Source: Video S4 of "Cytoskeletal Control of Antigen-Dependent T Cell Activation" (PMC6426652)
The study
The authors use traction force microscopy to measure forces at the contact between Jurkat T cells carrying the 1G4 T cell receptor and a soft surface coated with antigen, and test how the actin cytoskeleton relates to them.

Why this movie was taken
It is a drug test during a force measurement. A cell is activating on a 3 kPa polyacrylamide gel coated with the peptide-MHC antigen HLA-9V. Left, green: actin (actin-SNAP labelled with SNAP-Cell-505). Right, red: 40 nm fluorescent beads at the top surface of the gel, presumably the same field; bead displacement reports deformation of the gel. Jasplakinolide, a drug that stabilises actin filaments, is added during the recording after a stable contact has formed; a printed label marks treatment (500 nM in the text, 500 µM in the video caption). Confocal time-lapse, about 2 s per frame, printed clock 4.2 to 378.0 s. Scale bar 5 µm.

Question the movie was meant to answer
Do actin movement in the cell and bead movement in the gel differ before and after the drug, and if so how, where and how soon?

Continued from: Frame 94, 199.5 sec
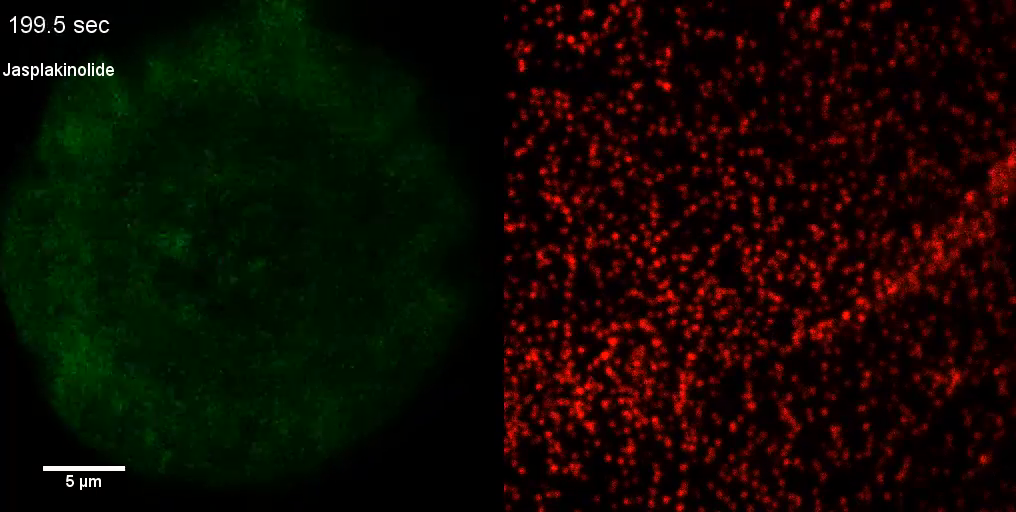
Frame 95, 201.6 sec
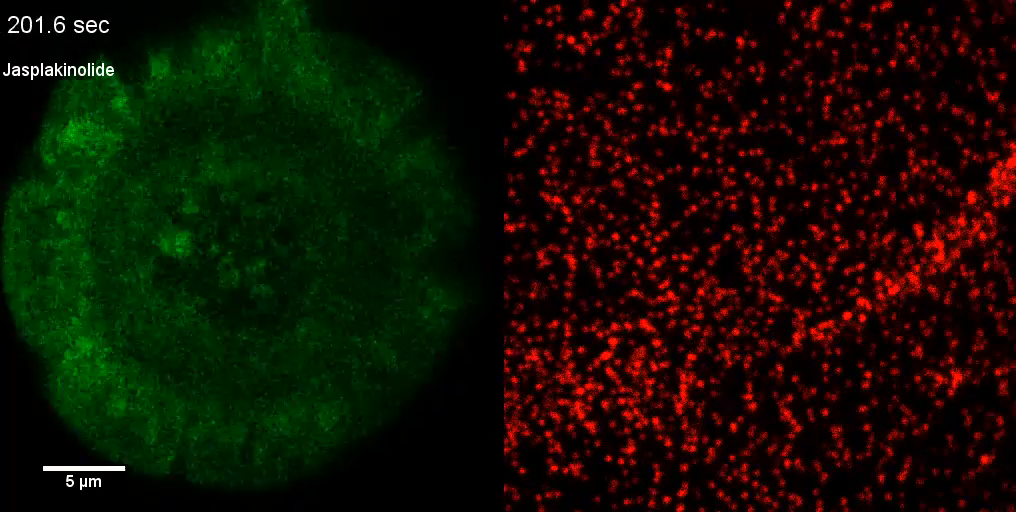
The T cell retains a well-organised but stalled actin contact about 36 s into jasplakinolide. Rim, middle and centre brighten together within 2 s as the beads sharpen, so this is refocusing rather than new assembly, and the rim pattern has not moved inward since 199.5 s. The large focus left of centre is again compact and in place, with several smaller foci around the actin-poor centre, which supports anchored filaments that the drug has not dispersed.

This clearer view makes the smoother left rim harder to dismiss as blur. Actin there forms a broad, granular band, without the baseline's crisp bars and wedges, and its brighter patches lie roughly 3-4 µm inside the edge. Reduced assembly at the edge, with older filaments stopped where the flow left them, could produce this. Just inside the band, a faint dark ring now separates it from the actin around the centre.

The upper left actin patch and the right-hand notches persist. Beads under the contact lie on average about 10 nm farther out than at 183 s, mostly under the lower half. That could be the first easing of the pull, but it is too small in one frame to be sure.

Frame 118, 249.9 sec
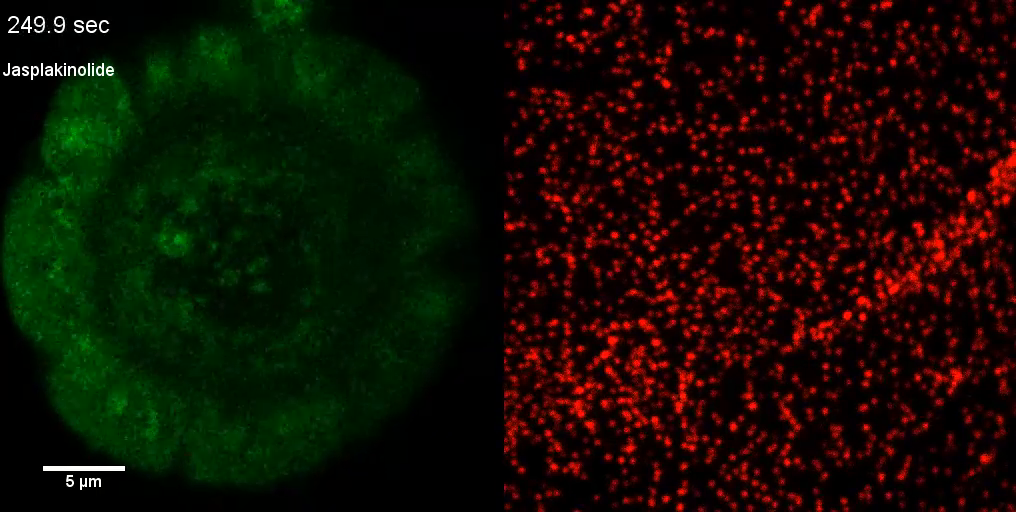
Between about 35 and 85 s after jasplakinolide, the T cell's rim stands still and its pull on the gel fades. Rim actin moves by less than about 5 nm/s, against 40-65 nm/s before the drug. The upper left lobe, the clefts around it and the right-hand notches keep nearly the same outline, whereas at baseline clefts opened and sealed within 10-20 s. Focus cannot hold a pattern still, so filament turnover itself has slowed.

Beads a few micrometres inside the edge slide back outward, from about 35 nm of inward shift to under 10 nm, with a time constant near 40 s and the lower half leading. The inward swings and releases fall to the level of beads outside the contact. Stalled actin therefore does not hold the gel tight: links probably let go without being reloaded by flow, or the network itself yields. Beads within 2 µm of the edge instead lie about 20 nm farther inward than before the drug, perhaps because the edge had retracted.

Actin also redistributes. From about 202 to 227 s the dark ring inside the rim deepens, most on the left and along the bottom, while the left rim becomes evenly filled. With flow stopped, the rim may keep its filaments while older actin just inside it is lost and not replaced. The large central focus persists and its smaller neighbours become more distinct, consistent with anchored filaments.

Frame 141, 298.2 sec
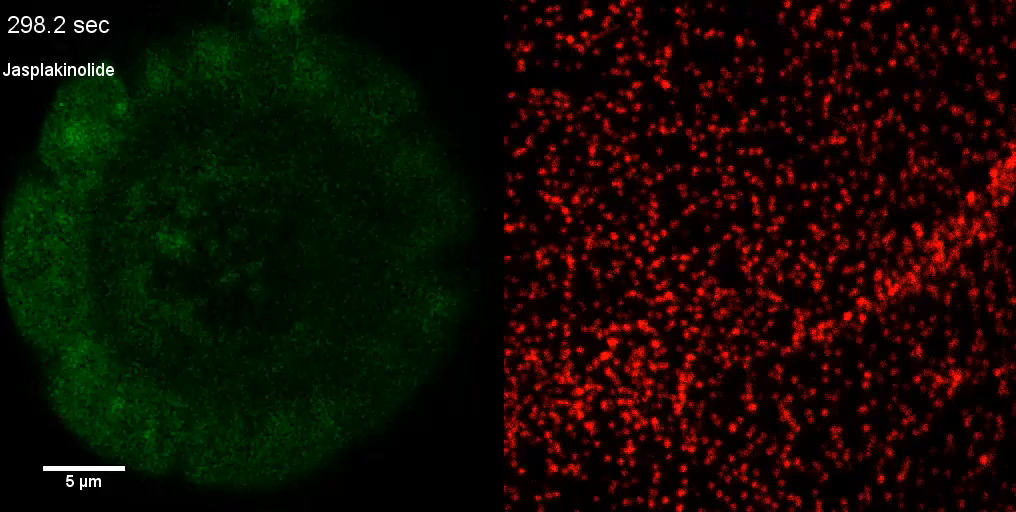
The T cell is now arrested and nearly slack, about 85 to 130 s into jasplakinolide. The left lobes, their clefts and the right-hand notches keep nearly the same outline for 48 s, and rim actin moves by less than about 5 nm/s. At this cell's own baseline speed, the rim would have been carried 2 µm inward in this time, so stabilised filaments have stopped the flow rather than merely smoothed it.

The dark zone inside the left rim stays in place without clearly widening. Myosin is therefore not still clearing this region inward at any speed visible here; a rim network holding its filaments fits better.

The large central focus keeps its position, but it and its neighbours weaken gradually along with actin across the contact. Bleaching, slow filament loss or a slight focus drift, since beads on the right soften too, could each explain this.

Beads inside the edge finish their outward return, moving by only a few more nanometres, and those nearest the edge relax as well. Inward swings are no more frequent than outside the contact. Much of the traction built during flow has gone, so intact, stable filaments alone did not sustain it. Any strain present before the recording would remain unseen.

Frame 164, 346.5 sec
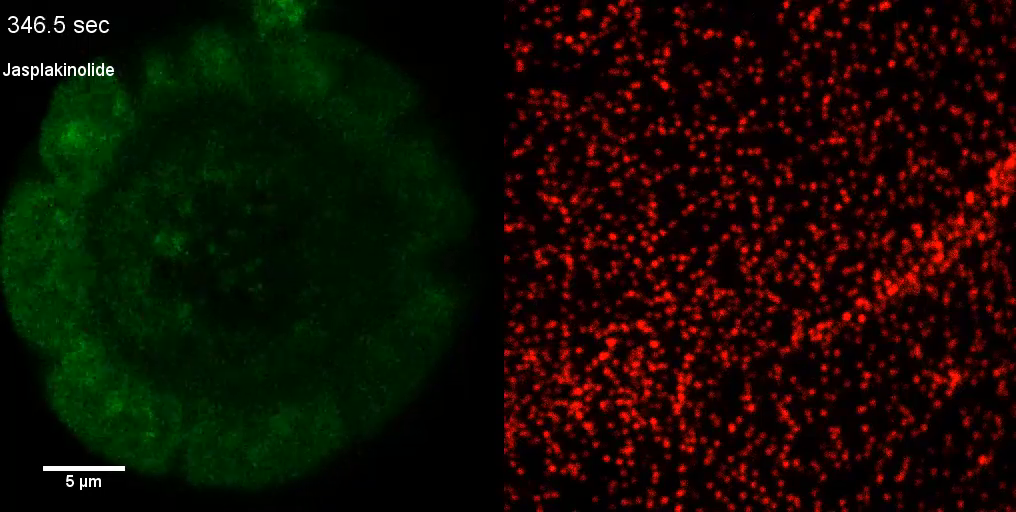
The T cell's rim actin stays locked in place, about 130 to 180 s into jasplakinolide. A compact actin spot in the lower left lobe can be followed for the whole 48 s and stays within a few tenths of a micrometre, as does the bright patch in the upper left lobe. At the baseline speed such marks would have travelled about 2 µm. Single landmarks thus agree with the stillness of the whole rim pattern, so the arrest is not just folds standing still above a moving network.

Rim and central foci brighten from about 307 to 338 s as the beads sharpen, then dim as they soften by 346 s, so these swings are focal rather than assembly or loss. The central foci keep their arrangement, unlike before the drug, when the smaller ones kept changing, and the dark zone persists. Clefts look slightly sharper, but none clearly opens or seals.

Beads under the contact now hold steady to within a few nanometres and show no inward swings beyond those of beads outside the cell. The gel has stopped relaxing, so the T cell and the gel are at rest together.

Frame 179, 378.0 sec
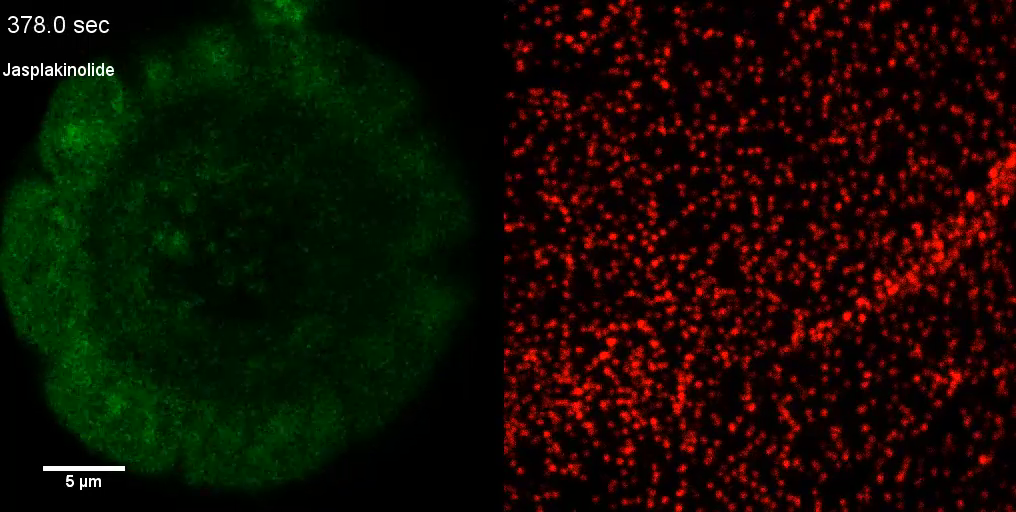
The T cell stays arrested to the end of the recording, about 180 to 210 s into jasplakinolide. The lower left actin spot, the upper left patch and the central focus hold their places, rim actin shows no inward movement, and no cleft clearly opens or seals. Actin across the contact dims from about 349 s and begins to recover by 378 s, in step with slight softening and sharpening of the beads, so focus is the likely cause.

Over the whole movie, the rim goes from flowing inward at 40-65 nm/s and remodelling within 10-20 s to holding its shape for minutes. The drug most plausibly does this by blocking filament disassembly and so starving new growth of monomer. Flow was still running 15 s after the label and had stopped by about 35 s.

The beads stay where they settled. The T cell built up an inward pull while its actin flowed, held it for the first 15 s or so of drug, and lost it over the next minute once the flow had stopped. Traction here therefore depends on moving, renewing actin, not only on having filaments in place. Only changes in strain are seen, so a small constant tension could remain.

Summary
The Jurkat T cell holds a broad, antigen-bound contact with actin rich at the rim and sparse in the centre. Before the drug, rim actin flows inward at about 65 nm/s in the first 45 s and about 45 nm/s afterwards, slowing to nearly zero at the centre. Other Jurkat contacts show the same inward slowing (PMC4956410). Clefts open and seal within 10-20 s, and the left, right and lower margins advance by about 1 µm. Beads a few micrometres inside the edge shift inward by 30-40 nm on average by about 150 s, and single beads swing inward by 0.1-0.27 µm and spring back.

Jasplakinolide is labelled from about 166 s. Flow and traction continue for about 15 s while the right margin notches. Focus is poor from 185 to 200 s. By 202 s rim flow is below about 5 nm/s and stays there to 378 s. The beads then return outward with a time constant near 40 s and are settled by about 250-300 s. Blocked filament disassembly, probably with monomer depletion, best explains the arrest. The contact neither collapsed nor detached.

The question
Both actin and bead movement differ before and after the drug. Actin flow stops around the whole visible rim, between 183 s and 202 s, that is about 17-36 s after the label, most likely early in that window. Outline change also falls, from 13-25 to 4-7 µm² per 21 s.

Bead movement changes in two ways. Inward swings within 6 µm of the edge, about three times as frequent as outside the cell before the drug, fall to the outside level; the drop is strongest 2-4 µm inside the edge. The shared inward shift holds to about 183 s, then is lost, first under the lower half. Loss of traction thus follows loss of flow, as expected if flow loads the receptors.

These shifts are tens of nanometres, near the limit of the beads. They show changes in strain, not total force. One cell without a vehicle control cannot exclude spontaneous quieting.

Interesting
First, the gel relaxes over about a minute although the filaments remain. Links may release one by one without being reloaded, or the stabilised network may yield. I am confident of the relaxation, less so of the cause. Labelling receptors while tracking beads, with and without myosin inhibition, would separate these. Beads within 2 µm of the edge briefly moved about 20 nm inward after the drug, which I cannot explain; edge retraction by persistent myosin pull, as in growth cones (PMC3281045), is one guess.

Second, small central actin foci change before the drug and then keep their arrangement, while a cluster left of the centre condenses into one patch and lasts to 378 s. Foci at receptor clusters are possible, but WASP-dependent foci of that kind were not found in Jurkat cells or in the actin-poor centre of primary T cells (PMC4355629). Co-imaging TCR, WASP and endocytic markers would test this.

Third, a dark ring inside the rim appears by 202 s and deepens to about 227 s, after the flow has stopped. It may mark where lamellipod meets lamella, with actin lost there and not replaced. Its presence is clear, its cause a guess. Photoactivated actin could show whether actin moves out or disassembles.

